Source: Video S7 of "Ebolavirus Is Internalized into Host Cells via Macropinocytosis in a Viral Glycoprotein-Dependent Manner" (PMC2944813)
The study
The authors label Ebola virus particles with a fluorescent dye, film them on living cultured cells, and test which uptake route the particles use.

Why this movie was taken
It follows virus particles and cell actin together in live Vero cells (African green monkey kidney epithelial cells) expressing eGFP-actin (green, reports actin). The particles are EbolaΔVP30, a biologically contained Ebola virus that lacks the VP30 gene and cannot replicate in ordinary Vero cells. Their envelope is labelled with the lipophilic dye DiI (red). Particles were adsorbed to the cells for 30 min on ice, then the cells were warmed to 37°C and imaged by confocal microscopy. Single panel, no inhibitor; a companion movie films cells without virus. The caption gives one image every 10 s during 10 min at 37°C, but the matching figure legend says every 15 s, and the file has 30 frames, so the exact timing is unsure. No clock or scale bar is visible in the first and last frames.

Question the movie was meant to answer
What do the labelled particles and the cell's actin do after warming to 37°C?

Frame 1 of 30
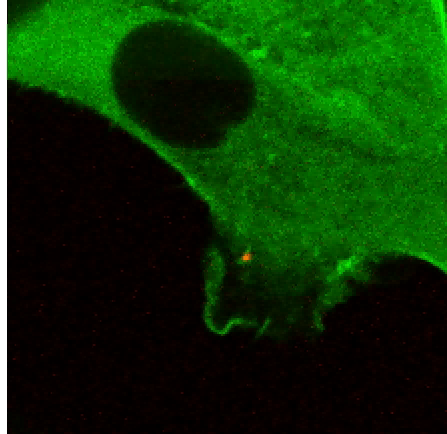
A Vero cell is holding a thin, actin-edged protrusion out over bare substrate, and one DiI-labelled Ebola particle, or a small cluster, sits at its base. In cells generally, actin monomers and filaments exchange constantly. Assembly beneath the plasma membrane pushes out lamellipodia and ruffles, while bundles along concave edges carry tension. Here eGFP-actin fills the cytoplasm as a diffuse, probably largely monomeric pool, is mostly excluded from the oval nucleus, and concentrates along the smooth edge beside it. The protrusion is dim inside, as expected if it is thin or partly out of the confocal plane, but actin is enriched along its wavy margin, in a short spike and in a brighter patch on the opposite flank. This looks like a ruffling edge, though one frame cannot show motion.

Ebola must be internalised before its envelope fuses, in endosomes according to other work. Cold lets particles bind but blocks uptake, and warming releases that block. The film therefore asks whether actin gathers around the particle and whether ruffles or small pits carry it in. A short actin streak already runs through the particle's position, about twice as bright as its surroundings. In fixed Vero cells, Ebola-like particles often lie against F-actin foci (PMC2940741), so this could be a virus-associated actin patch, but a small fold crossing it by chance would look the same. A single optical section cannot say whether the particle is outside or inside the cell.

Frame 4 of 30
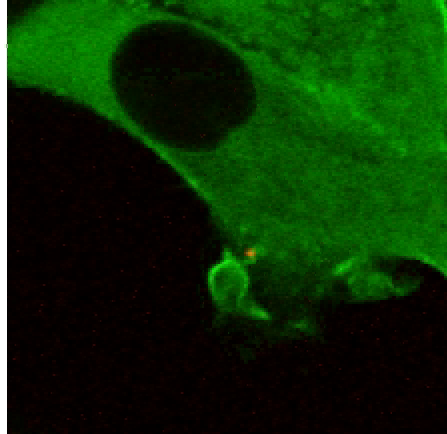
The Vero cell is actively ruffling: within three frame intervals, probably 30 to 60 s, it has rebuilt the protrusion's actin edge, which confirms the motion that the first frame could only suggest. The ribbon along the flank nearest the particle straightened, then a curved arm appeared inward of it, reaching almost to the particle, and the actin now forms a ring with a short tail. Probably Arp2/3-branched assembly pushed up a membrane sheet that curled back on itself, as in macropinocytic cups. But the ring's interior holds some eGFP-actin, so it may be a cup with its floor in view or a cytoplasm-filled fold or bleb. Closure cannot be judged from one optical section.

The opposite flank also extends a rounded lobe, so ruffling is not confined to the virus. The particle barely moves and lies just outside the ring, not captured in it. The short actin streak stays on the particle in every frame, at about twice the surrounding brightness, and in frame 3 the curved arm almost joins it. That persistence makes momentary overlap less likely. A small virus-associated actin patch would look like this, but so would a fold beneath the particle, so recruitment is suggested rather than shown.

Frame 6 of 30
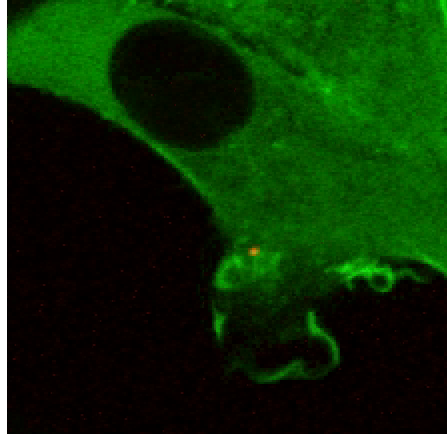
The Vero cell is pushing out a new ruffle while folding its older ones back, so assembly and collapse run side by side within two frame intervals. At the protrusion's tip, faint actin patches give way to a bright, curved ribbon beyond the earlier edge. The space behind it is nearly as dark as bare substrate, as expected if the ribbon is an upright membrane wall cut in cross-section and partly surrounding fluid, though it may also have risen into the focal plane.

On the opposite flank, the lobe breaks into branching folds, and one closes into a small ring with a dark lumen. That fits a fluid-filled macropinocytic cup better than the first ring did, but sealing is unproven.

The first ring opens, then shrinks toward the cell body, leaving a broad, diffuse actin patch around the particle. The distinct streak is lost in it, and actin at the particle stands only about one and a half times above its surroundings. The broad patch probably comes from the subsiding ruffle, but the streak was there before that ring formed, so a ruffle remnant does not explain all of the contact. The particle hardly moves, and nothing shows uptake yet.

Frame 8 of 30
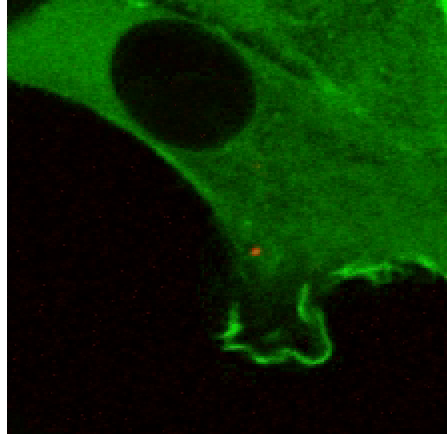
The Vero cell first completes its new ruffle, then draws it back toward the cell body. The separate ribbons join into one actin wall around the protrusion's tip, and by the next frame that wall has moved inward, buckled and sharpened into a spike at one corner. Buckling during retreat suggests that membrane and cortex are folding as the ruffle falls back, probably through retrograde actin flow, with or without myosin pulling. The dark space behind the wall narrows, and a faint actin patch appears in it, but no sealed compartment is visible.

On the opposite flank, the small ring flattens into the cell edge and dims. No ringed vesicle moves inward, so it may have collapsed or lost its actin coat after sealing.

The first ring has gone, and both the streak and the diffuse patch at the particle have faded to little more than the surrounding level. The early actin contact was therefore transient. It could have been a short-lived virus-associated patch or a passing fold, and because the particle stays put while it fades, it did not visibly carry the particle in.

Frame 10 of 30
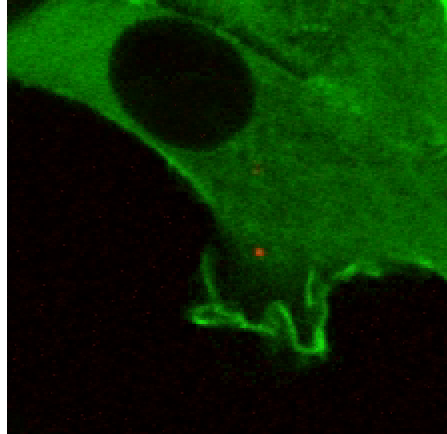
The Vero cell is now folding its ruffle unevenly, with one part falling back while its neighbours hold or extend, so the retreat seen earlier was not a general withdrawal. The middle of the actin wall buckles deep toward the cell body and leaves a narrow U-shaped lobe beside it. The corner spike grows outward, then appears as a slender loop with a darker centre, while a new actin arm rises along the flank nearest the particle. Local bursts of assembly, probably Arp2/3-driven, against continuing rearward flow would produce this mixture. The loop could be a cup, or simply a sheet doubled back on itself; it has not visibly pinched off.

The particle shifts only slightly and stays behind the ruffle, with the nearby actin patch now blended into the diffuse pool, so no actin coat or cup forms around it. A second, faint DiI spot near the nucleus becomes clearer. It may be another particle coming into focus, and its depth is unknown, so it does not demonstrate uptake.

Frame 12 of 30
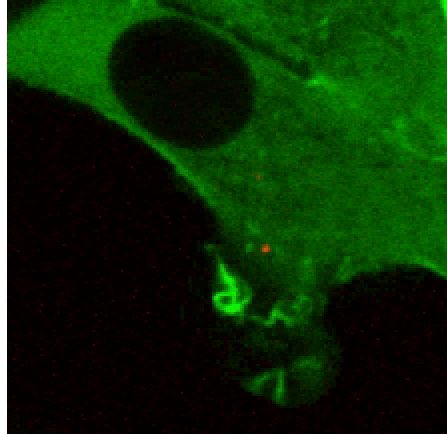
The Vero cell now pushes a new protrusion beyond its old ruffle edge. Two dim, rounded lobes emerge past the actin wall, then give way to a broader bulge with short, brighter ribs near its tip. The lobes first contain diffuse eGFP-actin without a bright rim, while the crumpled wall stays behind and fades in its middle. That fits bleb-like expansion, with membrane pushed past the old cortex and actin reassembling afterwards, but a thin lamella entering the focal plane could look similar.

At the corner, the slender loop first collapses into a thick fork, then a compact, intensely actin-rich ring with a dark centre appears there. This is the clearest macropinocytic cup candidate so far, although a curled fold remains possible. It is still joined to the flank and contains no visible DiI.

The particle shifts slightly inward, away from this ring. Small actin spots appear beside it rather than around it, so they show neither recruitment nor uptake.

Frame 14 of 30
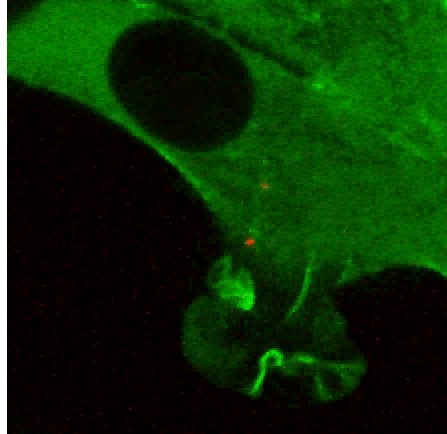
The Vero cell expands its protrusion sideways as well as outward while the actin scaffold inside is rebuilt. A smooth lobe swells on the flank below the former ring, first a faint crescent, then filled with diffuse eGFP-actin but still without a bright rim. That again fits bleb-like expansion, though a spreading thin lamella remains possible. The old buckled wall disappears, while short ribs at the tip grow into a hooked ribbon joined to folds on the far side, probably a new ruffle assembling and curling. A separate ribbon appears along the protrusion's opposite side and thins.

The ring, the best cup candidate so far, loses its dark lumen within one frame, becoming a dense, folded actin mass that then dims. No vesicle leaves it, so collapse is at least as likely as closure.

The dense mass first unfolds toward the particle, which stays still. In the next interval the particle makes its first large move, about a ninth of the nucleus's length, toward that flank and inward, while the gap to the mass widens again. No actin surrounds it, so it is not seen being drawn into the fold. The second DiI spot persists, supporting a real particle, but its depth is still unknown.

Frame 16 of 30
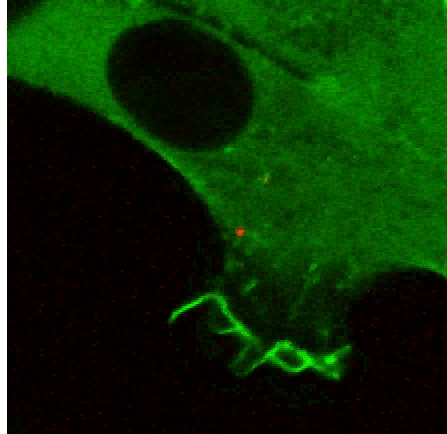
The Vero cell's smooth lobe now gains an actin rim and collapses, all within two frame intervals. A bright crescent first outlines the lobe while its interior dims; then the outline gives way to a bent ribbon pulled toward the rest of the ruffle. Late actin assembly followed by retraction fits the bleb-like reading, as a new cortex would let myosin pull the membrane back. The darkened interior also fits a thin sheet curling its edge up into a cup, and both processes may contribute.

At the tip, the hooked ribbon and its neighbours fold into a dark-centred, actin-walled ring. This is another cup candidate, but ribbons still join it at both sides and it contains no visible DiI. The dense mass left by the earlier ring breaks into fading fragments, favouring disassembly.

The particle moves away from that mass, toward the cell body, and the second spot edges toward the nucleus. Rearward cortical flow could carry surface-bound particles this way, as could transport inside vesicles. No lasting actin coat surrounds either one.

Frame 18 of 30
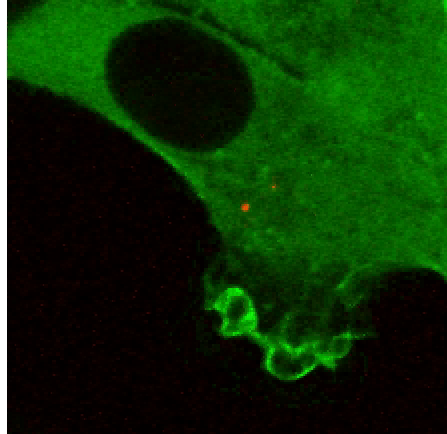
The Vero cell curls its flank ruffle into a thick-walled actin ring. The bent ribbon closes on itself as its outstretched arm shortens, then its walls thicken around a narrowing lumen. This is a strong macropinocytic cup candidate, but it stays tethered to the ruffle and sealing is unproven.

At the tip, the earlier ring flattens to a slit instead of leaving as a vesicle. Beside it, a faint lobe swells and gains a bright actin rim. Its weak-rim start again resembles a bleb building a cortex, although a widening cup would look similar.

The main particle moves further into the cell body, away from both rings. It blurs and dims, then sharpens, suggesting a change in depth, which could accompany uptake or surface motion. The second spot reverses, drifting away from the nucleus, and its overlapping actin fleck is gone. These opposing paths weaken shared rearward flow as the explanation and would suit separate vesicle transport, but neither particle has been seen entering through a cup.

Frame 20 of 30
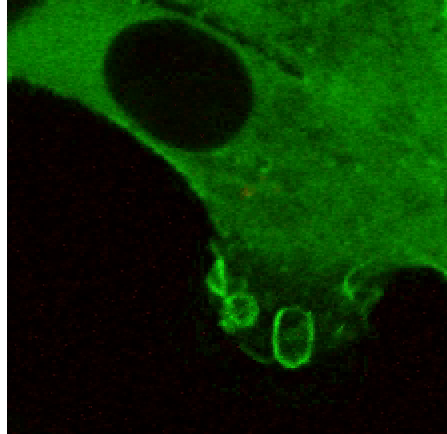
The Vero cell closes a large actin ring at the protrusion's tip within two frame intervals. The recently rimmed lobe first loses the wall on its side toward the cell body and becomes a U, with diffuse eGFP-actin spilling through its mouth; the walls then extend around this material to form a tall oval. Its interior holds more eGFP-actin than the thin protrusion around it, which favours a bleb assembling its cortex, although a macropinocytic cup with its floor in view could look similar. A faint arc beside it may be another weakly rimmed lobe.

The flank ring rounds up and loses its tether to the tip, then shrinks and dims while remaining joined to folds on its flank. It remains a cup candidate, but has not visibly pinched off.

The main particle moves further toward the nucleus, away from both rings, and no actin coat forms around it. Both DiI spots then fade together and smear, yet actin detail stays equally sharp, so the whole section has not simply lost focus. A brief fault in the DiI image or chance changes in depth could do this, and fading alone does not show fusion. The earlier dimming struck only the main particle, so it still fits a change in that particle's depth.

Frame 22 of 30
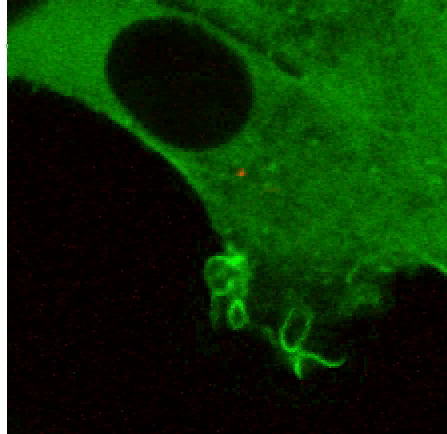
The Vero cell dismantles and reuses its actin rings rather than visibly releasing them as vesicles. The tip oval loses much of its diffuse interior eGFP-actin, then narrows, tilts and thins, especially toward the cell body, while a spike and a curved ribbon grow from its outer end. The interior, brighter than the surrounding thin protrusion one frame earlier, falls to about its level, though still well above bare substrate. That weakens the earlier bleb reading and suits a curled wall standing on a thin sheet, as in a cup with its floor in view, though a focus shift could also darken it. On the flank, the ring noted before gives way to a hook and ribbons. A new ring swells from the neighbouring folds, then crumples into a dense actin mass as a smaller, dark-centred ring appears beside it. This is probably rapid local assembly and disassembly; sealing remains unproven.

The main particle brightens again and keeps moving toward the nucleus, so its dimming was not dye loss. The second spot fades after a brief recovery, suggesting separate changes in depth. The main particle's sustained inward path suits vesicle transport, but surface flow remains possible. No actin coat surrounds it.

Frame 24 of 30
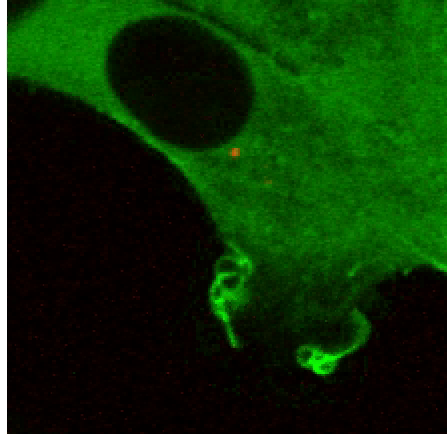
The Vero cell rolls its ruffles into ever smaller folds while extending fresh edge. At the tip, the oval cup candidate disappears within one frame, and a smaller ring forms at its outer end where the spike stood. That ring then crumples into a dense actin knot with two or three tiny lumens. The attached ribbon meanwhile lengthens and arcs back toward the cell, probably through continued assembly along a curling sheet. On the flank, the small ring fades and the folds become a chain of dark pockets with a straight projection. No ringed vesicle moves inward, so collapse remains as likely as sealing.

The main particle keeps moving inward, its second step about two-thirds of the first, until only about a tenth of the nucleus's length separates it from the nucleus. It stays bright and without an actin coat. Being in focus beside the nucleus, in a section that cuts through it, favours a particle inside the cell, probably in an endosome carried along microtubules. Section thickness is unknown, so the surface is not excluded, and its entry was not seen. The second spot is weakly visible again, so it had not lost its dye.

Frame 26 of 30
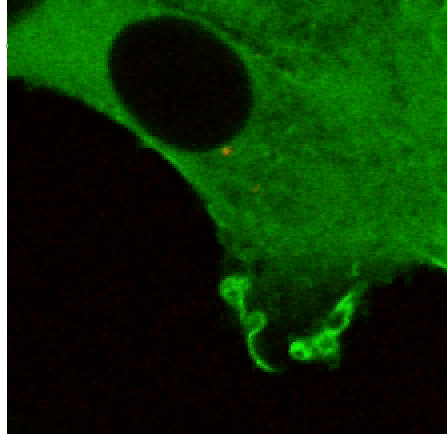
The Vero cell keeps recycling its ruffles into new folds, and its two actin-rich flanks now reach toward each other across the protrusion's tip. On the flank that held a chain of pockets, the straight projection splits into two arms. One interval later the pocket nearest the cell body has lost its curved actin wall, but a dark space remains in its place and a second hollow shows in the thin cytoplasm beside it. Either the pocket opened to the medium or it persists as a fluid-filled vesicle without an actin coat. Beyond it, a compact ring joins through a small loop to a long, curved arm that almost meets the tip folds. The tip knot first thickens, then spreads into linked rings, while its ribbon and a new parallel one frame an elongated dark pocket. Probably local assembly extends these sheets while bending and retraction fold them; the actin-walled rings stay connected and none visibly pinches off.

The main particle pauses, then slides along the nuclear rim and slightly closer to it. A small spot of actin signal overlaps it, about 1.4 to 1.5 times its surroundings; this is no ring, and image compression may contribute. A vesicle inside the cell is still favoured, though its depth is unproven. The faint second spot steps away from the nucleus and partly back, again moving independently, if it is the same particle.

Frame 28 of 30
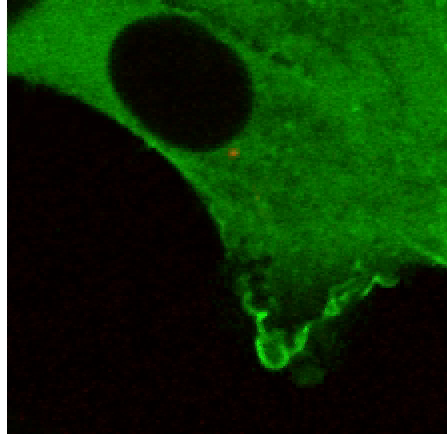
The Vero cell joins its two ruffling flanks into one actin wall around the protrusion's tip, then bends that wall into a pouch. The long arm first reaches the tip folds, while the compact ring behind it and the linked tip rings lose actin. One interval later the wall curls into a rounded, bright-edged pouch, still open or weakly walled toward the cell body. Its interior holds diffuse eGFP-actin, so it may be a cytoplasm-filled fold or a cup with its floor in view. In macrophages most macropinosomes form when neighbouring ruffles collide (PMC8355319), so this meeting is a plausible place for closure. Beyond the pouch, a dim, rimless lobe appears, again resembling an early bleb. On the far flank, the dark pocket shrinks into a small knot as a fresh wavy edge forms nearer the cell body.

At the protrusion's base, on the flank where the pockets lost their actin, several eGFP-free hollows now lie in the cytoplasm, and one keeps its place across both frames. They could be sealed, uncoated macropinosomes, or gaps in a thinning sheet.

The main particle pauses again, then steps back along the nuclear rim, undoing most of its last slide, as the actin signal over it fades. The second spot dims and drifts away from the nucleus. Such stop-and-go, independent motion suits vesicle transport, but entry through a cup remains unseen.

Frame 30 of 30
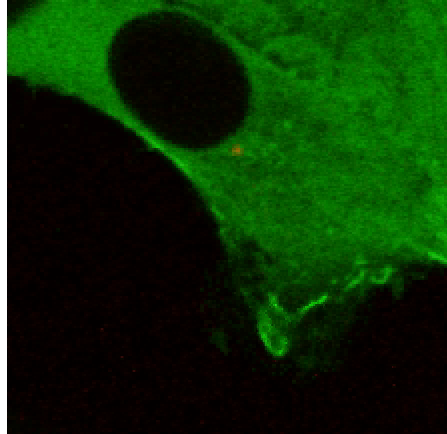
The Vero cell breaks up its joined actin wall while squeezing the pouch shut. The pouch first narrows into a thick-walled oval capped toward the cell body by diffuse eGFP-actin. One interval later the oval dims and its cap gives way to a short ribbon that meets a straight one in a V. The pouch stays attached, so sealing is again unproven. On the far flank, folds gather and then curl into a small open hook. The dim lobe shrinks to faint haze without gaining a rim, so my early-bleb reading of it is weakened; a thin sheet leaving focus fits as well.

At the protrusion's base, three of the hollows hold their places and a fourth appears nearer the cell body. Their persistence fits fluid-filled vesicles, but the cytoplasm around them also dims, so a thinning, retracting sheet explains them equally well. None contains DiI.

The main particle stays by the nucleus with no actin coat, and the second spot fades from view, probably by leaving focus.

Overall, ruffling continues to the end while one particle travels inward, probably inside a vesicle. That is compatible with macropinocytic uptake, but no particle was seen entering a cup, and this movie alone cannot show that virus triggered the ruffling.

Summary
Times are approximate, assuming 10–20 s per frame. A Vero cell ruffles by assembling actin beneath its plasma membrane, probably through Arp2/3, while retraction folds the sheets back. Folds that close can trap fluid, and potentially virus, as macropinosomes. Here one protrusion ruffles throughout. It rebuilds its edge by frame 4 (0.5–1 min) and buckles unevenly by frame 10 (1.5–3 min). It then makes actin-walled rings at its tip and flank (frames 12–24, about 2–8 min). Most rings visibly open, crumple or fade, and none is seen to leave as an actin-coated vesicle. Late on, the two flanks join into one wall, which forms a narrowing pouch and breaks up (frames 28–30, 4.5–10 min). Meanwhile eGFP-free hollows appear at the protrusion's base where pockets lost their actin (frames 26–30); they may be uncoated vesicles or thinning cytoplasm.

The main Ebola particle starts on a short actin streak, which fades by frame 8. It drifts slowly along the protrusion's base, no nearer the nucleus, through frame 13. It then travels about two-thirds of a nuclear length along a nearly straight path, reaching the nucleus's side by frame 24, and shuttles along the nuclear rim. A fainter DiI spot moves independently. The path suits vesicle transport, probably along microtubules.

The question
The movie answers partly. It clearly shows what actin does: the cell ruffles continuously and folds its ruffles into cup-like rings (frames 12, 16, 18, 20 and 24). It also shows a labelled particle moving from the protrusion's base to the nuclear rim (frames 13–24) and staying there (frames 24–30), without a lasting actin coat. Actin overlaps the particle only early (frames 1–7) and, weakly, beside the nucleus (frames 25–27).

It does not show how the particle entered. No DiI lies inside a ring, no ring visibly seals, and a single section cannot separate surface from interior. Ruffling is already present in frame 1. The companion movie of chilled, rewarmed cells without virus shows stress fibres and slow edge shifts but no ruffles or rings in 10 min. About 2% of the field changes strongly per interval here, against almost none there. That supports a link to the virus, and other work finds that Ebola enlarges Arp2 clusters and increases uptake of dextran into large vesicles in Vero cells (PMC2940741). But each movie shows only a small field, and ruffling varies between cells. The results are compatible with macropinocytosis but do not prove it.

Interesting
1. The cell confines strong ruffling to one protrusion, while the concave edge beside the nucleus keeps a smooth actin band. Local Rac activity beside a contractile, tension-bearing edge could explain this. I am confident of the pattern but not its cause. Rac and RhoA biosensors, or local Rac photoactivation, would test it.

2. Some lobes begin filled with eGFP-actin and rimless, and one gains a rim before collapsing (frames 14–16). Blebs and ruffles may both supply folds here, but thin sheets changing focus could look similar, so confidence is low to moderate. Fast 3D imaging with a membrane marker and fluid dextran, with and without blebbistatin, would separate them. The dextran would also show whether the late hollows at the base are sealed macropinosomes.

3. The nucleus has an indentation facing the protrusion in frame 1, and its outline is smooth there by frame 10. Its sectioned area grows about 8% from frame 2 to frame 10, as a dark cleft deepens along its far side. This could be mechanical recovery after cooling, an organelle pressing on the nucleus, or a focus shift; the cleft changing at the same time makes a focus shift more likely. Confidence in a real shape change is low. Z-stacks with lamin and microtubule markers, comparing chilled and unchilled cells without virus, would test it.

